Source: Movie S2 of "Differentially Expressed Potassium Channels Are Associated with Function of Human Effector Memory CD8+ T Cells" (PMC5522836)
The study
The authors sort effector memory CD8+ T cells from the blood of healthy volunteers into two subsets, with high or low IL-7 receptor alpha (IL-7Rα), and compare their potassium channels (Kv1.3 and KCa3.1), proliferation, cytokine production and motility.

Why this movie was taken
It is one of four representative movies covering both subsets on ICAM-1 alone or ICAM-1 plus the chemokine SDF-1α. This one should show IL-7Rα-low cells on ICAM-1 alone, the ligand of the integrin LFA-1. Motility assays used freshly sorted cells without T cell receptor stimulation unless noted, on a flat coated polymer surface under agarose, at 37°C. Single-panel differential interference contrast, 40× objective, no fluorescent marker. The methods give one image every 15 s for 10 min, which fits the 41 frames. The listed 10 µm scale bar is not visible in the frames supplied.

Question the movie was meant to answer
How do these cells behave on ICAM-1 alone, do they change shape or move, and how far?

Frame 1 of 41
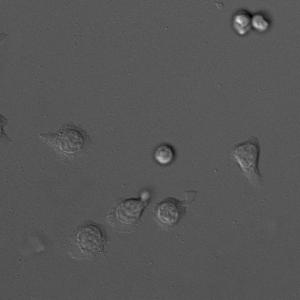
These are human effector memory CD8+ T cells, probably the IL-7Rα-low subset, resting on ICAM-1 with no chemokine and no T cell receptor stimulus. In T cells generally, LFA-1 binds ICAM-1 and couples it through talin to actin. Polymerising actin pushes a thin lamellipod forward while myosin II contracts the rear into a uropod. Kv1.3 and KCa3.1 let K+ out, keeping the membrane negative so that Ca2+ can enter, and Ca2+ helps regulate adhesion and contraction. The movie asks whether ICAM-1 alone is enough to make these cells spread, polarise and travel.

The population is already mixed. At least five cells have engaged the surface: their bodies lie flat, with low contrast and visible internal texture, and several have a faint skirt of thin membrane, which suggests integrin-supported spreading. Some are also polarised. One is wedge-shaped with a drawn-out end, another extends a pointed process, and a third narrows to a stalk tipped by a round knob, perhaps a uropod, a bleb or attached debris. By contrast, the single sphere and the touching pair stay round and refractile, so they are weakly attached, unresponsive or dying. One frame shows shape but not movement, so which ends lead is still unknown.

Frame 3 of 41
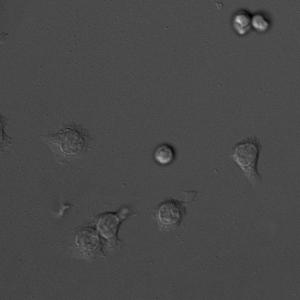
One cell is now migrating on ICAM-1: the knobbed cell has advanced about one body diameter in 30 s, at similar speed in both steps. Its thin margin leads and the knob follows at the same pace, which places the knob at the rear and favours a uropod, although a bleb or debris carried there remains possible. A fine strand trailing from the knob is probably a retraction fibre, membrane still stuck to the surface as the rear pulls away. Probably actin polymerisation and new LFA-1 bonds advance the front while myosin II contraction and bond release free the rear.

The front touched the neighbouring cell midway, and the two bodies now abut. The migrating cell has since spread membrane along the neighbour's side, so contact may be redirecting it.

The other flattened cells rework their thin margins but barely shift, and the round cells are unchanged. Adhesion alone therefore does not mean travel.

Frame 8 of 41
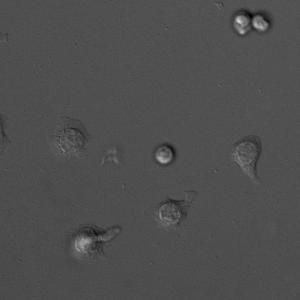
The migrating cell has moved its bulk onto its neighbour, probably crawling over it, although squeezing underneath is possible. Over 75 s its body narrowed and shifted about one cell diameter, leaving one thick, high-relief mass in place of two flat bodies. The knob lagged, and the rear stretched into a rod, so the front and cell body advanced faster than the tail retracted. That strengthens the uropod reading. Probably the front gripped the neighbour, perhaps through LFA-1 and ICAM-1 on its surface, while myosin II squeezed the body forward. The membrane spread along the neighbour's side was withdrawn, so my suggestion of redirection looks wrong.

The other spread cells remodel without travelling. One swapped its pointed side process for a broad fan on another side, and the wedge-shaped cell smoothed its wide margin while keeping its tail. The round cells are unchanged.

A small shape-changing fragment, perhaps a motile piece of cell, moved steadily past while nearby specks stayed put; passive drift remains possible.

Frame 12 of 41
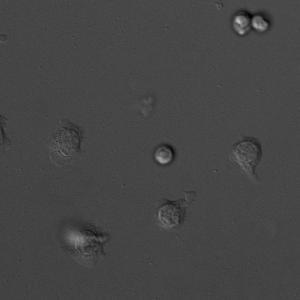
The migrating cell is now drawing in its rear while its front probes without gaining ground. Over 60 s the trailing rod shortened and thinned into the cell mass. Meanwhile a lobe on the far side reached out, pulled back within 15 s, then reached out again at a different angle. The lobe is blurred, so it probably rises above the focal plane, which favours crawling over the neighbour rather than squeezing underneath. A front without ICAM-1 beneath it would probably lack the LFA-1 bonds needed to turn actin-driven protrusion into travel, though the neighbour may also be holding it.

The spread cell nearest the fragment withdrew its broad fan and widened its margin on the opposite side, with only a slight body shift. Its polarity therefore seems unstable. The wedge-shaped cell and the cell with the triangular process mostly flicker at their edges, and the round cells remain inert.

The fragment moved about two spread-cell widths in a nearly straight line while losing focus, so passive drift now looks likelier than crawling.

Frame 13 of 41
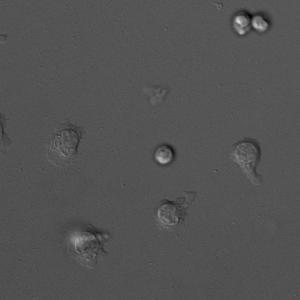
The migrating cell still fails to gain ground beyond its neighbour. Over 15 s its raised front lobe stayed blurred and nearly in place, its outer edge drawing in by less than a fifth of a body width. The neighbour's contour is in focus at the same time and partly visible through the blurred mass, which supports a cell crawling over a neighbour that remains flat on the ICAM-1. Probably a front lifted off the surface can protrude but finds too few LFA-1 bonds to pull on. The small knob still projects at the rear, so the tail is not fully drawn in.

The wedge-shaped cell has sharpened its polarity. Its tapering side has become a narrower, slightly longer stalk with a blunt end, while its body has barely shifted. Local contraction behind an anchored tip could do this, but so could cytoplasm pushed into a new protrusion, so the stalk is not yet clearly a uropod.

The fragment moved on by about half a cell width, on nearly the same line and still blurred, which fits passive drift above the surface better than crawling. The other spread cells only rework their margins, and the round cells remain inert.

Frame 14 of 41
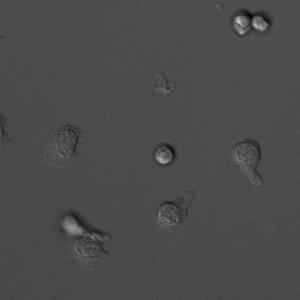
The migrating cell has now pushed most of its visible bulk off its neighbour, so my reading of a stalled front was premature. Within 15 s its raised lobe advanced about half a spread-cell width and became a thick, smooth body. A narrow neck still joins it to the rear strand and knob along the neighbour's edge. Probably myosin II contraction squeezed cytoplasm forward through the neck while the rear stayed stuck. The body is blurred and shows no thin margin, so it probably sits above the ICAM-1 and has few LFA-1 bonds there; a loosened cell swinging on its tether is also possible.

The neighbour reappears as a flat, textured cell with its skirt intact, which supports the crawling-over reading. It lies roughly a fifth of a body width from where it was before contact, so it stayed attached but shifted while being crossed.

The wedge-shaped cell's stalk now ends in a rounder, more distinct tip, while its body stays put. The fragment slowed and came into sharper focus, which reveals its branched outline. That suits drifting debris sinking onto the surface better than a crawling cell piece. The round cells remain inert.

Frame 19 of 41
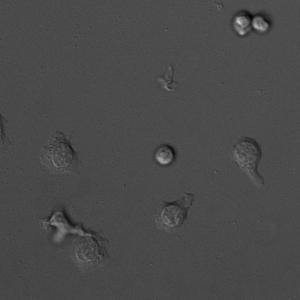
The migrating cell has probably regained a grip on ICAM-1 beyond its neighbour. Its raised body first drew back and compacted over about 45 s, then extended again within 15 s. It now shows a sharp-edged body with fine forward projections, while a second, blurred lobe still probes off to one side. The rear has stretched into a long strand along the neighbour's edge and the knob is no longer distinct, so front traction probably pulls against a tail that LFA-1 bonds still hold. This active reshaping argues against a loosened cell merely swinging on its tether.

The spread cell that had widened its margin has moved its body about half a width into that margin, fairly steadily, leaving a ragged fringe behind. Protrusion there did become travel, though slowly.

The wedge-shaped cell's rounded tip thinned back to a taper within 15 s, so it was transient. The fragment came to rest within about 15 s and then kept its shape and focus, as debris that has landed and stuck would. The round cells remain inert.

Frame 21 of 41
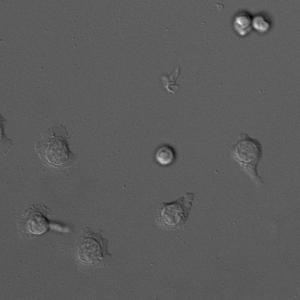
The migrating cell has crossed its neighbour and settled back onto ICAM-1, in two quick steps. Within 15 s the blurred side lobe was drawn in or merged into the body, and the front became a flat, textured foot with fine projections, joined to the neighbour by a thick rod. Over the next 15 s the rear came free, and the rod's contents emptied into the foot, which became a rounded body with a ruffled skirt at almost the same spot. That is about one body width beyond where the body lay 30 s earlier. This supports the regained-grip reading: probably new LFA-1 bonds held the front while myosin II contraction pulled the rear free. The remaining tail is short, blunt and blurred, so it is probably a uropod lifted off the surface, as described for T cells on ICAM-1 (PMC2994845).

The neighbour held its place through these two steps with its skirt largely intact. Since first contact it has shifted about a third of a body width, so the crossing did not detach it but may have pushed it.

The spread cell above extended a thin, rounded lobe with only a slight body shift. The wedge-shaped cell thinned its tail and raised a small bump opposite, without travelling. The fragment tilted slightly, so it is not firmly stuck. The round cells remain inert.

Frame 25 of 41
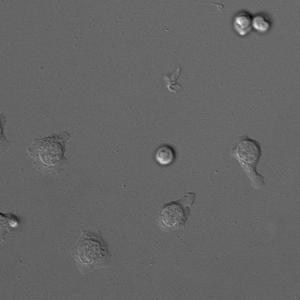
The migrating cell has resumed directed travel on ICAM-1 and is now leaving the field rear last. Over the first 30 s its raised tail shortened to a stub while the body flattened and spread a broad lamella. It then elongated within 15 s, its front passed out of view, and its rear sped up, advancing about a third and then half of a body width in the last two steps. Probably new LFA-1 bonds under the front let actin push outward again while myosin II contraction gathered the rear. The tail condensed into a compact knob back in focus, which favours a uropod over carried debris.

The wedge-shaped cell's tapered tip swelled within 15 s and remained a broad foot behind a narrow neck. Unlike the earlier rounded tip it persisted, so it may be an adhesive protrusion, but the body has not followed.

The spread cell above withdrew its lobe, shifted about a quarter width and formed angular margins. The neighbour and the triangular-process cell only remodelled, and the round cells remain inert.

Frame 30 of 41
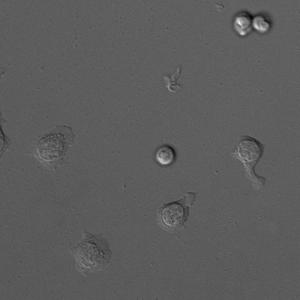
The migrating cell has left the field: only its knob remained after 15 s, and it was gone by 30 s. The cells still fully in view keep reshaping on ICAM-1 without clear travel, so sustained migration here was the exception.

The spread cell above the former crossing site is repolarising. Its angular margin on the far side was drawn in early, while a small process opposite grew over the last 30 to 45 s into a smooth, broad fan. Its body shifted only slightly toward the fan, probably because actin pushes membrane out faster than LFA-1 traction and myosin II contraction can move the bulk.

The wedge-shaped cell's foot collapsed to a taper, then re-formed within 30 s at about the same spot, so my reading that it persisted was premature. The tip is probably anchored there while its membrane is remodelled.

The triangular-process cell kept its process at about the same length and width, and the neighbour redistributed its skirt. A cell at the field's edge pushed a margin inward. The round cells remain inert.

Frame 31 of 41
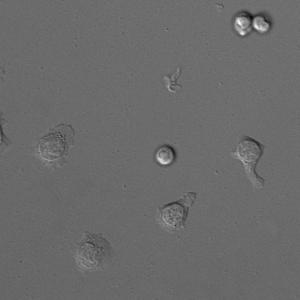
The spread cell above the former crossing site is extending its new front while its body barely follows. Over 15 s its fan reached a little further with a smooth outer edge, and the body became rounder. The coarse texture between body and fan was already there in earlier frames, so it does not show granules or folds newly gathering at the front. Ragged membrane persists on the opposite side, so adhesions there probably still hold the rear against the pull of the front.

The triangular-process cell kept its process as a broad wedge of about the same width, with its tip in place. The wedge-shaped cell's foot lost its side hook but kept its position, which supports an anchored tip with labile membrane.

The edge cell drew its margin into a point, the neighbour trimmed its skirt slightly, and the round cells remain inert.

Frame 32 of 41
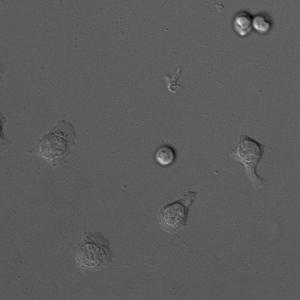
The spread cell above the former crossing site is still pushing its front out faster than its body follows. Over 15 s the fan's smooth edge advanced again by a small fraction of a cell width, while the body edged only slightly after it. Coarse folds or granules remain at the fan's base. The rear lost its smooth rim and became ragged, with a small speck just outside it that may be membrane left behind. Probably contraction is starting to pull on rear LFA-1 adhesions that have not yet let go.

The neighbour, once crawled over, now shows a rounder body set off by a crease from a broad, lobed skirt on one side. It may be gathering its membrane into a front, but it has not moved.

The wedge-shaped cell's foot thinned again to a faint taper at about the same spot, consistent with an anchored tip and labile membrane. The triangular-process cell rounded off a corner but kept its process. The edge cell drew back its point, and the round cells remain inert.

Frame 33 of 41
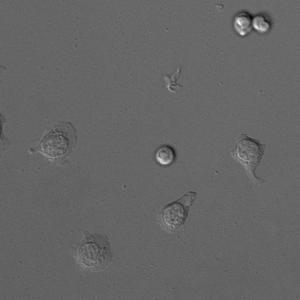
The spread cell above the former crossing site has organised its ragged rear into a tail, so front and back are now clearly opposed. Within 15 s the loose membrane behind it was gathered into a smooth rim. A short taper now runs from the body, directly away from the fan, to a small knob close to where the speck lay. That speck was therefore probably the tip of a thin tether still joined to the cell, not membrane left behind. The body moved only slightly toward the fan, whose edge became more angular with little net advance. Probably myosin II contraction is pulling in the rear around a few LFA-1 bonds that still hold the tip, so polarity is being set up ahead of travel.

The wedge-shaped cell's foot narrowed to a thin, hooked strand at the same spot, again suggesting an anchored tip. The triangular process smoothed into a clean-edged wedge, and the neighbour's skirt became more angular; neither body moved. The round cells remain inert.

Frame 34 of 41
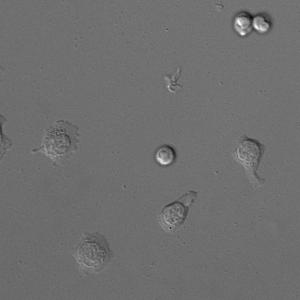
The spread cell above the former crossing site keeps its front and tail opposed, but its margins have become unstable. Over 15 s its fan changed from a smooth-edged sheet to a ragged, scalloped one with little net advance, perhaps because protrusion became patchy, with some parts of the edge pulling back between LFA-1 contacts. The body edged slightly toward the fan and the tail tip crept after it by about the same small amount, less than a tenth of a body width. The strand between them is thin and straight, so it is probably under tension, with a tip that has begun to slip rather than a fixed anchor. The smooth rear rim broke up into loose fringe again, so I overstated how firmly the rear had been organised; a small focus change may add to the coarser texture.

The wedge-shaped cell's hooked strand refilled into a broader foot at the same spot, another cycle of labile membrane around a probably anchored tip. The neighbour rounded its angular skirt without moving. The edge cell pushed a pointed margin back into view, while the triangular-process cell changed little. The round cells remain inert.

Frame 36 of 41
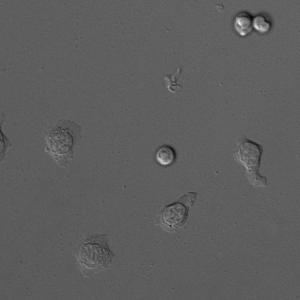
The spread cell above the former crossing site has let go of its tail. The knob moved about halfway to the body within 15 s and reached its edge by 30 s, so the strand shortened from its tip rather than breaking and leaving the knob behind. Probably the last LFA-1 bonds at the tip failed and myosin II tension reeled the tether in. Release gave little travel: the body moved only a small fraction of its width toward the fan, so the tether was not the main thing holding it. The fan became a smoother, fainter sheet again, while granular membrane on another side drew out into a point, leaving polarity less clear than I described.

The wedge-shaped cell's foot kept broadening through both steps, and its body lengthened toward it, perhaps as cytoplasm entered, though this foot has collapsed before. The neighbour pulled in part of its skirt and shifted slightly. The triangular-process cell changed little, and the round cells remain inert.

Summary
These CD8+ T cells appear to move by coupling actin-driven protrusion to ICAM-1, probably through LFA-1, while myosin II contracts the rear. Neither the molecules nor the potassium channels are visible here. At the start, spread, flattened cells lay beside three round, refractile ones, which stayed inert.

One cell polarised and travelled. It advanced at once (0–0:30), lay on a neighbour by 1:45, and moved its raised, unstable front off it by 3:15. It re-spread on ICAM-1 by 5:00, then left the field, its front by about 5:45 and its rear by 6:30.

The other spread cells mostly remodelled in place. The cell above the crossing site crept about two-thirds of a body width by about 6:00–6:45, then mostly returned. On the way back it set up a fan and an opposed tail by 8:00 and reeled the tail in by 8:45. The wedge-shaped cell's foot repeatedly collapsed and refilled. In the last 75 s this remodelling went on: the wedge-shaped cell's foot thinned again, the triangular process swelled at its tip, and no cell in view migrated. Protrusion and contraction were therefore common, but persistent coupling to travel was rare.

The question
The movie answers this partly. The spread cells do change shape on ICAM-1 alone, within single 15 s intervals, as the wedge-shaped cell shows (frames 1, 13, 32, 36, 41). One of five spread cells fully in view migrated. At first it covered almost half a body width per 15 s. By frame 21 it lay just over three body widths from its start and went further before leaving, so its total distance is a minimum. The others ended within about half a body width of where they started (frames 1 and 41), and the round cells did not travel. Such a minority fits activated human T cells on ICAM-1, of which 19% migrated on average, while some moved only around a fixed contact point (PMC3428288).

In the companion movies, cells swept more of the field relative to their own area than here, most of all with SDF-1α. With one field per condition, and immobile cells and debris counted too, this cannot establish typical speed, subset differences or any role for SDF-1α or potassium channels. Without a visible scale bar I cannot give micrometres.

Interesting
1. The migrating cell crossed a neighbour (frames 8–21) without detaching it. The neighbour shifted about a third of a body width by frame 21, and about half by frame 41, long after contact ended, so pushing is not the whole cause. Crawling over is likely, because the neighbour's contour stayed in focus while the body over it was blurred; using ICAM-1 on the neighbour is a guess. Z-stacks with LFA-1 or ICAM-1 blockade would test both.

2. The wedge-shaped and triangular-process cells kept their process tips near fixed sites for ten minutes while membrane there came and went. Long-lived adhesions may restrain these cells. In T cells on ICAM-1, blocking the Ca2+-dependent protease calpain slows LFA-1 bond release and leaves cells elongated with stuck rears (PMC2994845), so slow bond release is one candidate. TIRF imaging of talin or high-affinity LFA-1, then local tip release, would test it.

3. Tail release did not launch the cell above the crossing site. Its tail tip was already creeping before it was reeled in (frames 33–36), and the body kept about the same slow pace before and after, so weak front traction or unstable polarity may limit travel. Confidence is low, from one event. In activated human T cells KCa3.1 gathers at the uropod, and blocking it, but not Kv1.3, reduces migration (PMC3428288). Traction imaging with Ca2+ recording, with and without SDF-1α or KCa3.1 blockers, could test whether that matters here.

